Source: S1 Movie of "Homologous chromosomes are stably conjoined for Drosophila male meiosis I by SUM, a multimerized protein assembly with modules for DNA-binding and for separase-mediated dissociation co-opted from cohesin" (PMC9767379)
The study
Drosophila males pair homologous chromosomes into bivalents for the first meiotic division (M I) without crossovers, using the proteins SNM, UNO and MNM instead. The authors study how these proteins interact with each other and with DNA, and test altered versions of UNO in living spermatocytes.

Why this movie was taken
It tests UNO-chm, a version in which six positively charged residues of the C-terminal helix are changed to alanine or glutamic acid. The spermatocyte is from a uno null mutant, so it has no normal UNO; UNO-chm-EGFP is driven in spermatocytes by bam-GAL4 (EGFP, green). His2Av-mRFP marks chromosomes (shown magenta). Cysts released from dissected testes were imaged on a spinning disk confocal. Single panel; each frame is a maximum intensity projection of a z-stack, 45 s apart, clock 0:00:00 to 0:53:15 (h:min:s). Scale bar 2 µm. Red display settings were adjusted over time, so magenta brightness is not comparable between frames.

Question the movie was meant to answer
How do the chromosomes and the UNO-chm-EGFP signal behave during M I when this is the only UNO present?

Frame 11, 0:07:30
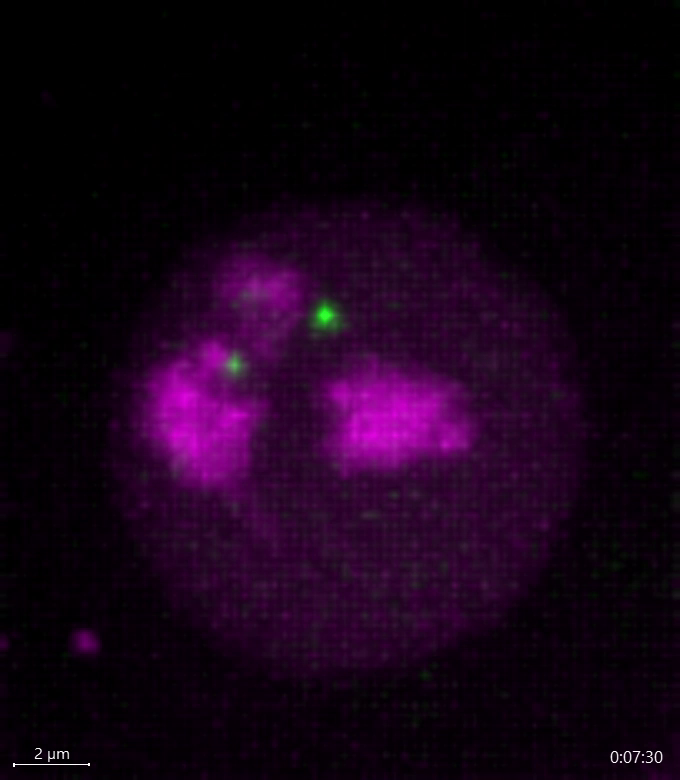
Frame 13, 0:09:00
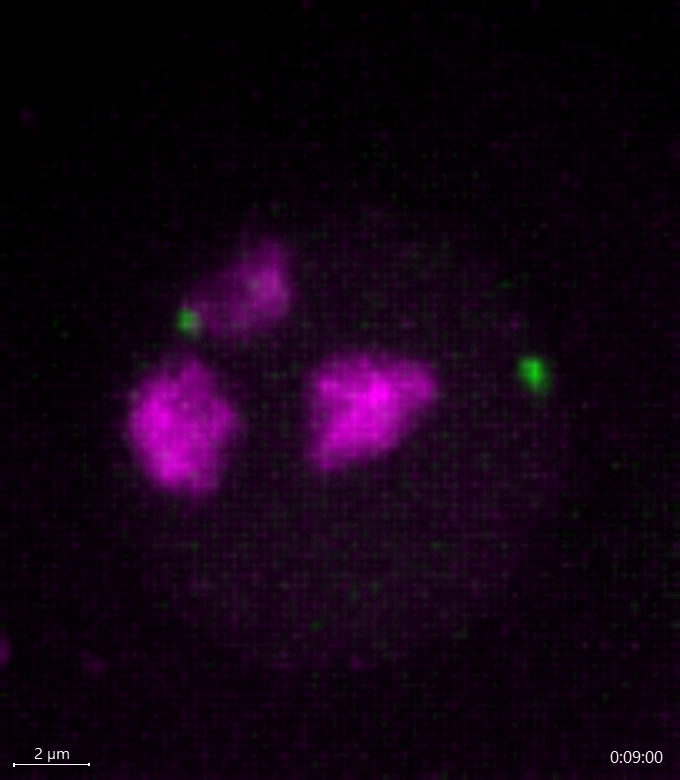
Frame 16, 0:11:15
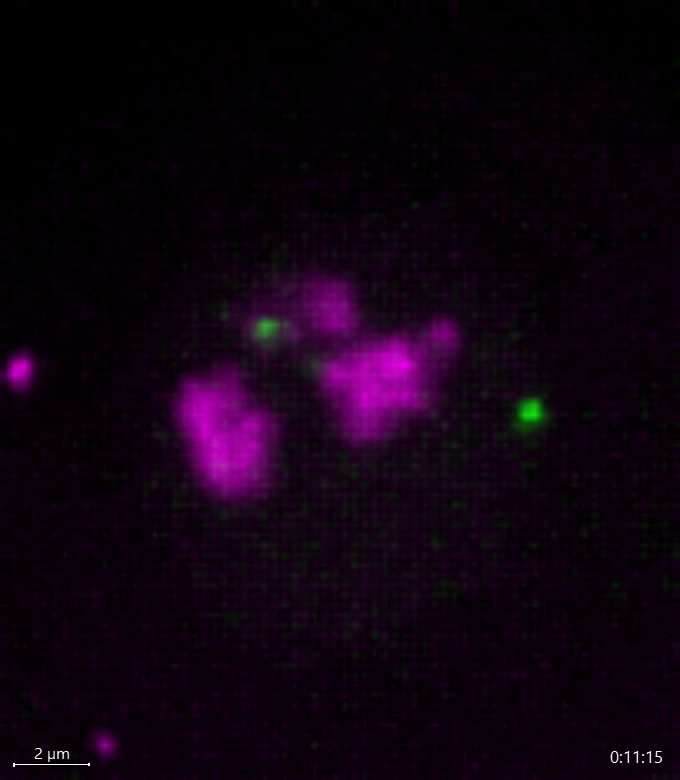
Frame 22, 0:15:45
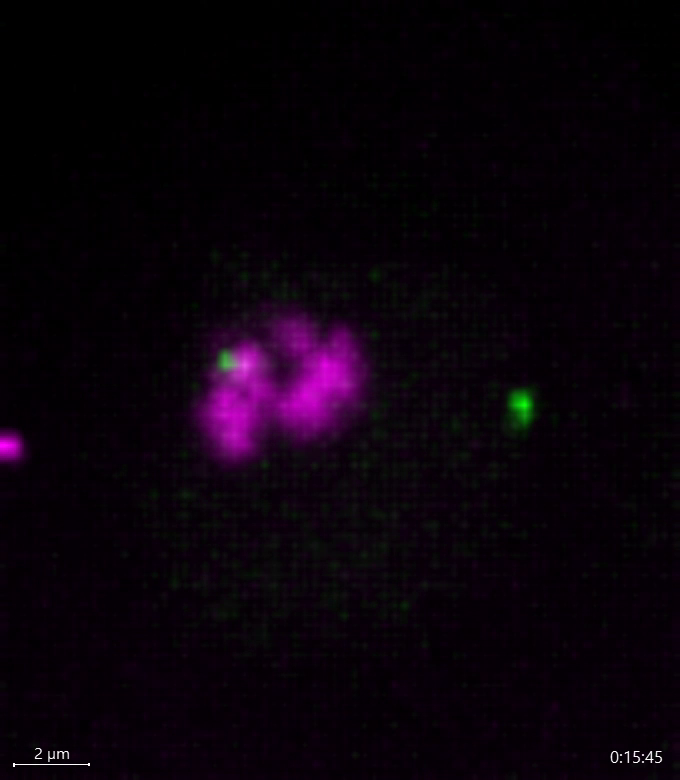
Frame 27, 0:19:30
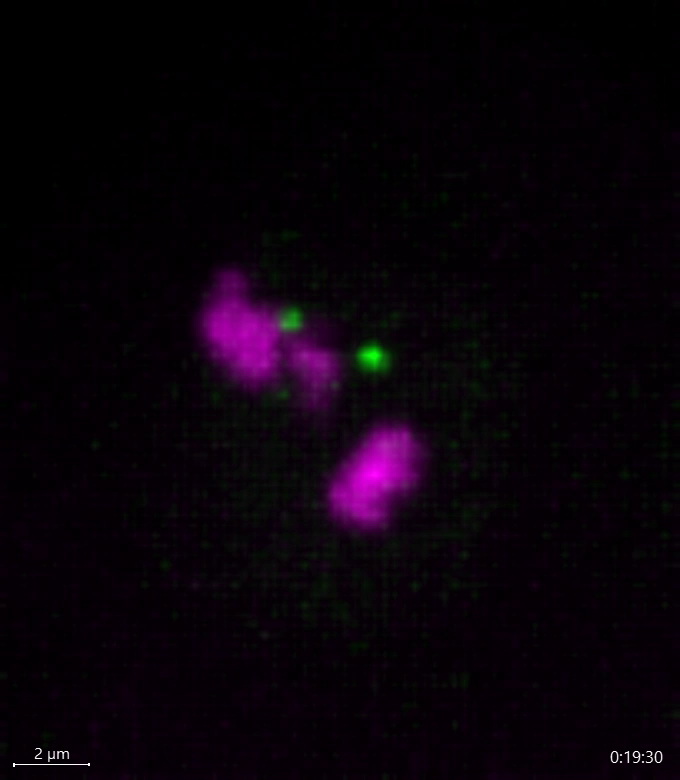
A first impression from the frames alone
The main UNO-chm focus survives as one compact body away from resolved chromatin for over 30 minutes. Seen: a single bright focus wanders micrometres away from any resolved His2Av, reverses direction, brushes several masses and leaves them, yet stays compact. Known: normal UNO is concentrated on the X-Y rDNA region. Inference: the helix charges may be needed to keep the cluster on DNA but not to assemble it, so cluster assembly and DNA anchoring may be separable. A rDNA strand too thin to see remains the main alternative.

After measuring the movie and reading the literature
Protein dot leaves the chromosomes and roams
In one dividing fly sperm-precursor cell whose only UNO protein is a mutant that binds DNA poorly, the brightest dot of that protein comes off the visible chromosomes and roams as one compact body for over half an hour, which the authors themselves already report.

Drosophila males hold homologous chromosomes together with an SNM-UNO-MNM glue, most concentrated where X and Y pair. This spermatocyte has only UNO-chm, whose last helix has lost its positive charge. The first reader saw the main UNO-chm dot leave the chromosomes yet stay whole.

That is in the pixels, for one dot in one cell. Until about frame 10 it sits on or beside chromatin. Over frames 11-57 it lies a median 2.1 µm, at most 6.4 µm, from segmented His2Av, beyond 1 µm in 32 of 46 frames; with more generous masks this falls to 27 or 22 of 46. It moves a median 2.2 µm per 45 s, against about 0.5-0.6 µm for chromatin and 0.8 µm for the second dot. Size and flux show no decline until frame 64. It is not away throughout: the longest clear excursion is 15 minutes, and it comes back to chromatin several times.

One check first went against a simple reading. The second dot also scores beyond 1 µm from the strict mask in 15 of 46 frames. It has faint chromatin beside it, however: with the lowest threshold it is never beyond 0.6 µm, and local red excess appears in 11 of 20 such frames. The main dot shows that excess in 0 of 36. A very thin rDNA strand remains possible. In S2, with a UNO that keeps the XY bivalent joined, the dot is beyond 1 µm in 0 of 38 frames. No other UNO-chm movie is available.

The cause is inferred. A protein assembly that keeps its internal contacts but has lost its grip on DNA fits the paper's biochemistry: weak DNA binding, retained SNM and MNM binding, multimerising domains elsewhere. The proposed clean separation of assembly from anchoring is only partly supported. UNO-chm fails to form sub-nucleolar foci, its late dots are weaker and more variable, free dots occur in 17% of cells, the second dot here stays with chromatin, and nobody imaged SNM or MNM in the free dot. Earlier off-chromosome dots were presumed aggregates; loss at anaphase I argues against an inert one.

The finding is not new. The authors call it unexpected, describe dots unlinked to His2Av and far faster than chromosomes, cite this movie, and mark the dot in Fig 5H. Added here are the track, the distances and the local His2Av comparison. Whether the dot is a complete DNA-free glue assembly needs rDNA FISH and SNM/MNM imaging.

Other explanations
1. Non-native overexpression aggregate: about 22%. For: GAL4-driven transgene; earlier off-chromosome dots in delayed-expression cells 'presumably reflecting aggregates formed as a result of overexpression'. Against: it vanishes at anaphase I, as the paper says normal UNO does, so it is not inert. Not separable from the best explanation without partner labelling.
2. rDNA strand or fragment too thin to see: about 7%. For: His2Av is not a DNA dye, and the second focus shows that chromatin beside a dot can fall below the mask threshold. Against: no local red excess in 0/36 frames where the second focus gave 11/20; steps several times those of chromosomes. A thin strand is not excluded.
3. Artefact (drift, debris, projection, spliced frames): about 1%. Second focus and chromosomes do not share the motion; only frames 2 and 37 and probably 69 (same coordinates) repeat; true 3D separation cannot be smaller than projected.

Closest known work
Nearest: PMC9767379 (source; opened): same cell, same observation, plus its frequency. Left as new: only the track, the distances, and the comparison of local His2Av between the two dots of this cell.
PMC6538143 (opened): dispersed MNM-EGFP dots without chromosome association at prometaphase I after delayed expression, and off-chromosome dots presumed aggregates; early MNM-EGFP dots not associated with chromatin. Same: conjunction protein in dots off chromosomes. Differs: unmutated MNM/SNM, altered timing or level, no tracking in the passages read.
PMC7529252 (opened): normal UNO in chromosome-associated dots, most prominent on the sex bivalent.
PMC5268736 (abstract only): synaptonemal complex proteins form polycomplexes off chromosomes; related kind, other system.
PMC9612826 (abstract only): TEF recruits conjunction proteins to chromosomes.

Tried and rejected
A brightest-spot track swapped foci at frame 17 (false 7.8 µm step); corrected in checks. Distance to a single-threshold mask proved insufficient as evidence of detachment: the second focus also scored >1 µm in 15/46 frames, so thresholds 30 and 20 and a local red test were added. One main-focus frame reached a +4.9 count excess, just under the cut of 5. MSD rises from 6.2 to 30.7 µm² over 16 frames, but spindle movement is mixed in, so no diffusion or tether model was fitted. Searches found no later work on this dot.

